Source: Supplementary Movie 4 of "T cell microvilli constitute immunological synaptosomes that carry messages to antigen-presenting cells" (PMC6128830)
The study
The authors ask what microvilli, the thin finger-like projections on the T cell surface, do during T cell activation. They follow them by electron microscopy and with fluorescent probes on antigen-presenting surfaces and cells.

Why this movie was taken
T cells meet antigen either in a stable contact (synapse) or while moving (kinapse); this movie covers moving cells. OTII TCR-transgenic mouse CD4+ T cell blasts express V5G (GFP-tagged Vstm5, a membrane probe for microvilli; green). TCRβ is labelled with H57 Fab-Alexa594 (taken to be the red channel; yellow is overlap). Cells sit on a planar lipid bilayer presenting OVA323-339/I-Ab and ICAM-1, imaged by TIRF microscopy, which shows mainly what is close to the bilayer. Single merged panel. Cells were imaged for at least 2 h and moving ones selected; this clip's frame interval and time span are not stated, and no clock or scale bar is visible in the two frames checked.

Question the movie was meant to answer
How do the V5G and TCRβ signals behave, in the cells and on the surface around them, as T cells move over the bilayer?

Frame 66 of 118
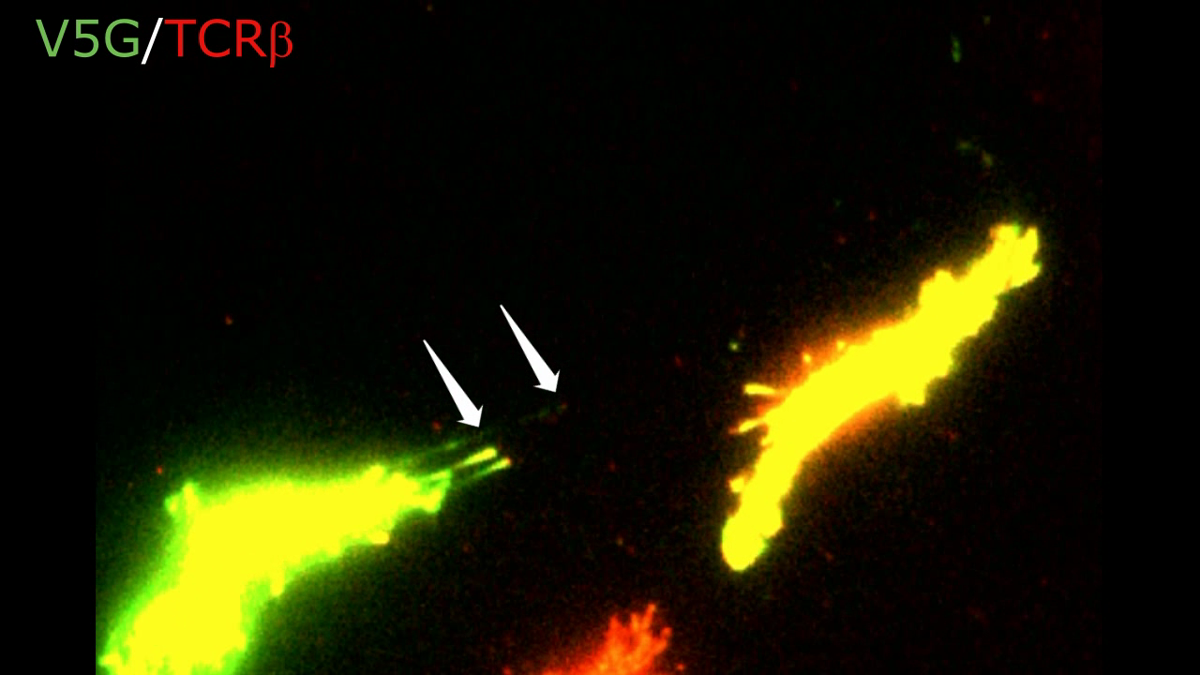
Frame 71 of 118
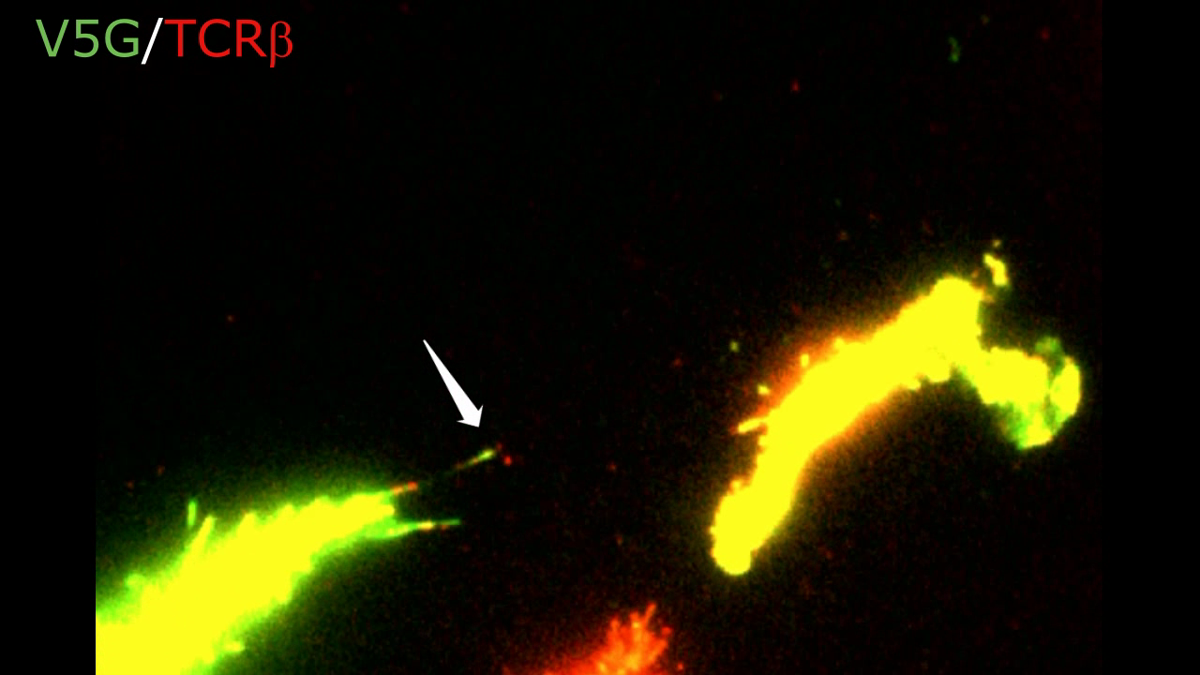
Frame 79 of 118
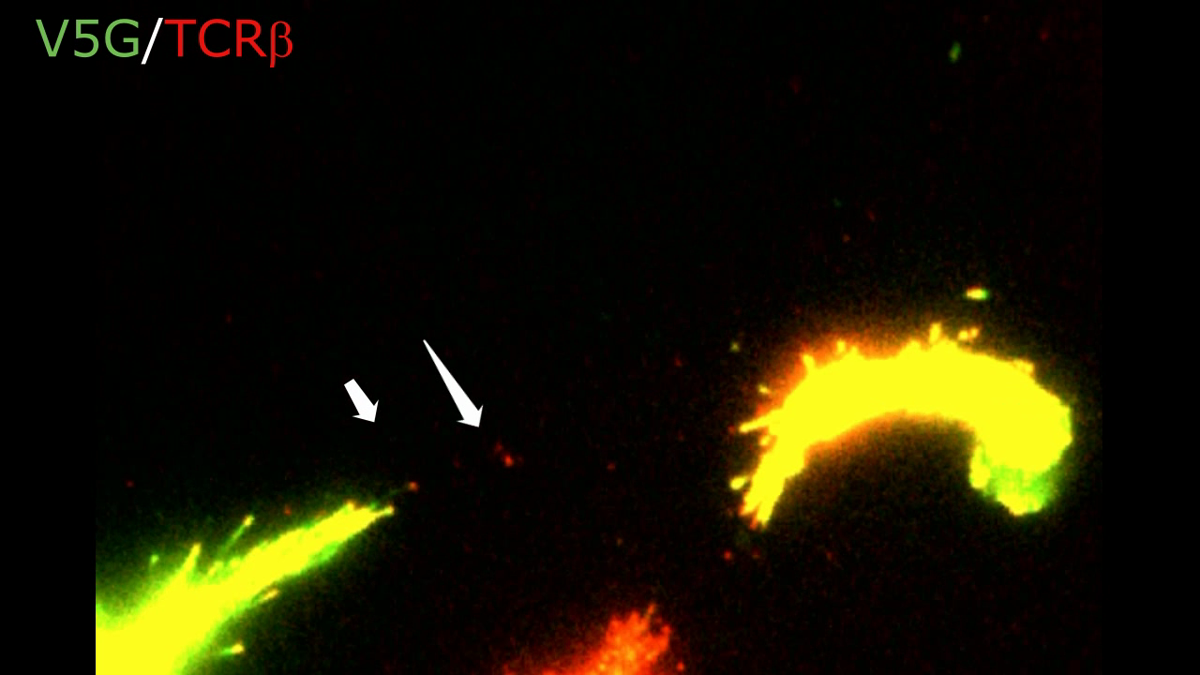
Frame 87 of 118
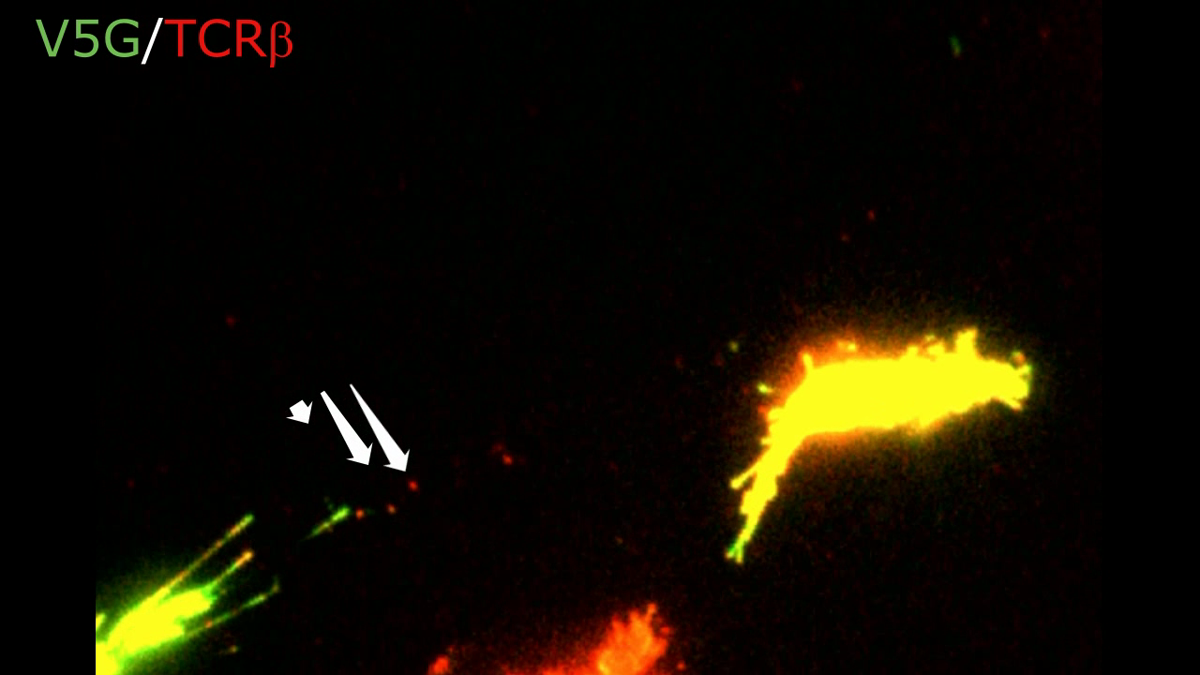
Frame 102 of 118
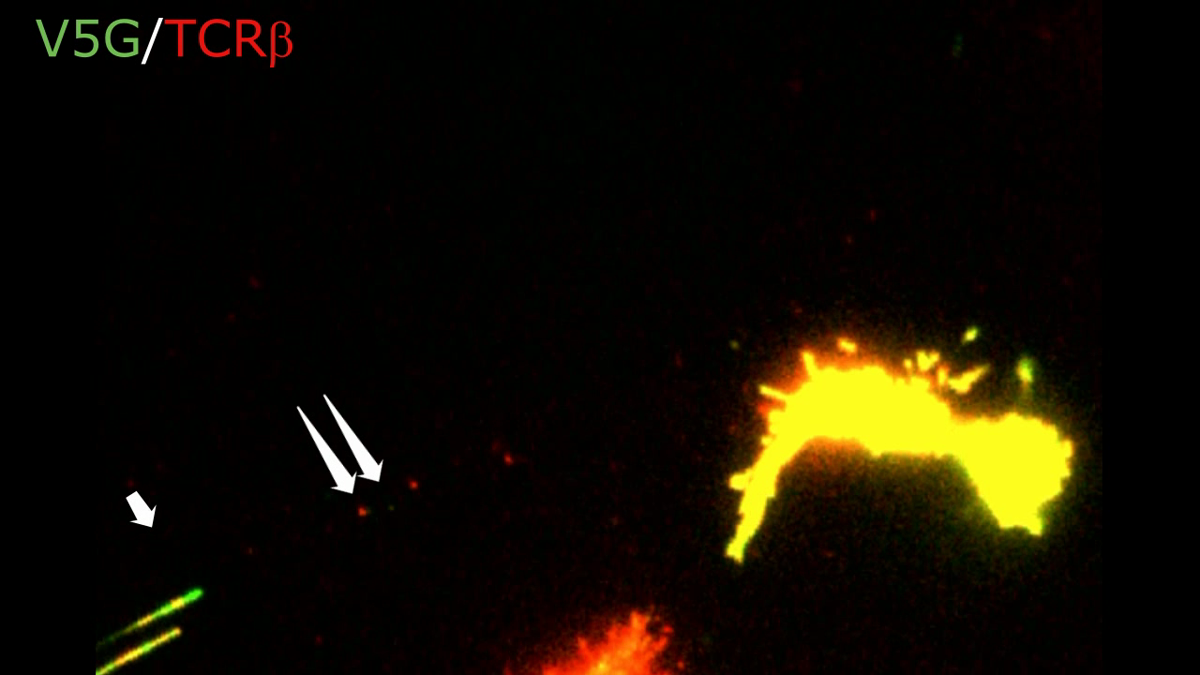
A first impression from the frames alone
V5G is lost from attached remnants while TCRβ stays in place. Frames: fibre ends that carried V5G become TCRβ-dominated dots that hold position (71-73, 77-87) and persist to about 107, while V5G shafts vanish. The both-marker deposit beside the central cell keeps both over a longer time, so uniform V5G bleaching is a poor explanation. Inference: receptor may remain on pMHC in a tiny remnant, or be pulled out of the membrane or clipped, while the microvillar envelope recoils. If some dots lack membrane entirely, that would be receptor extraction, not microvillus shedding.

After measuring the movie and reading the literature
Receptor dots dim green behind crawling T cell
As one crawling T cell pulls away, receptor-rich spots stay on the surface while the green fibre label thins out, cleanly measurable in one spot of four; a reviewer and the authors had already noted the loss, and whether a trace of green membrane remains cannot be told from this movie.

The tests that would decide the question cannot be run on this file: there is no lipid dye, no CD3ζ, no raw two-channel data and no bright red spot known to lack V5G. A brightness-matched control that I could run came out against part of my first reading.

What is seen: when one crawling T cell pulls away, its trailing fibres leave receptor-rich dots. I followed four clear dots and one weak one, all from one cell. In one of the four, D2, green falls sharply over about seven frames while red barely changes, as a green thread withdraws. Two others also dim in green, but cell halo or overlapping fibres spoil the measurement; the fourth shows no such drop. Once free, the green/red ratio is flat in three of four. One of the four loses its red too. Some fibre tips leave no dot and some fibres keep both labels. So 'V5G lost, TCR stays' holds for some dots, not as a rule.

All four clear dots keep more green than a thousand empty positions, which goes against complete loss. But other red spots of similar brightness show as much green relative to red, so this green is not proof of membrane. Another stationary spot loses green relative to red without any fibre leaving. Extraction of receptor from membrane is therefore neither supported nor excluded.

The likeliest account, about 55%, is that receptor-rich fibre tips stay stuck while a green-rich shaft withdraws; the D3-D4 thread was green-rich in most sampled frames. Cause and mechanism are untested.

The finding is already in the source paper's record. Fig. 3d uses this cell. Supplementary Fig. 4c shows its separate channels at 15 s steps, with TCR dots staying and green fading. A referee asked why the red dots lose V5G and whether they arise independently of microvilli; the authors answered laser quenching, and the referee accepted the revision. Fig. 5a shows V5G+ fragments persisting for minutes behind a crawling cell, which fits poorly with rapid general quenching. Later work by the group reports released TCR particles overlapping a membrane stain.

No other movie opened can repeat the test (0 of 3). What remains is a time course, clean in one dot of four, that fits separation somewhat better than quenching. Interest is low.

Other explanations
(1) GFP quenching or bleaching (authors' answer): about 15%. Against: D2's fast fall (1 of 4) and flat later ratios (3 of 4); the fibres and central deposit keep green; Fig. 5a shows V5G+ beads persisting over minutes. For: Movie 1 remnants dim, and the spot at (230,320) goes from G/R 0.34 to 0.03-0.06 while red only halves. (2) TCR extracted from membrane, or free Fab: about 10%. Not excluded here, because residual green cannot be assigned to V5G; D1b has almost none. No positive evidence; later bulk data show TCRβ+ particles overlapping a membrane stain. (3) TCR vesicles budded independently of microvilli, the reviewer's proposal: about 10%. Ectosome trails are known. Against: these dots lie on fibres. (4) Display scaling, threshold or halo as main cause: about 10%. For: checks. Against: authors' separate-channel stills show the same fading.

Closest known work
Nearest: PMC6128830, the source (opened): same cell, same loss, noted in review and put down to quenching. Left as new: only a per-dot time course, clean in 1 of 4 dots, and a doubt about quenching. PMC10205730 (passages opened): same group; V5G+ protrusions fragment behind migrating OTII cells, TCRβ+ particles overlap a plasma-membrane stain; no per-dot V5G loss in the passages read. PMC6748831 (passages opened): kinapses leave TCR ectosome trails on bilayers; different label. PMC6682677 (passages opened): source group's review; TCR at microvillus tips, particles separate in kinapses. PMC8222282 and PMC5674152: search abstracts only (CD45 tip exclusion; migrasomes). Choudhuri 2014 not opened.

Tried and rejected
Withdrawn from my first version: that residual green in D1-D4 shows retained membrane, and that colour leak is unlikely; brightness-matched spots do not support either. Also withdrawn: that uniform bleaching is rejected outright; (230,320) loses green relative to red. Complete V5G loss: not shown (green above empty positions in 4 of 4 clear dots) but not ruled out. Moving particles: rejected for D1 and D2 only. D3 as a persisting TCR dot: rejected. First central-deposit coordinates were wrong, relocated in a check. First dot search caught title and arrow pixels. Movies 1 and 3 cannot test a two-colour trail.

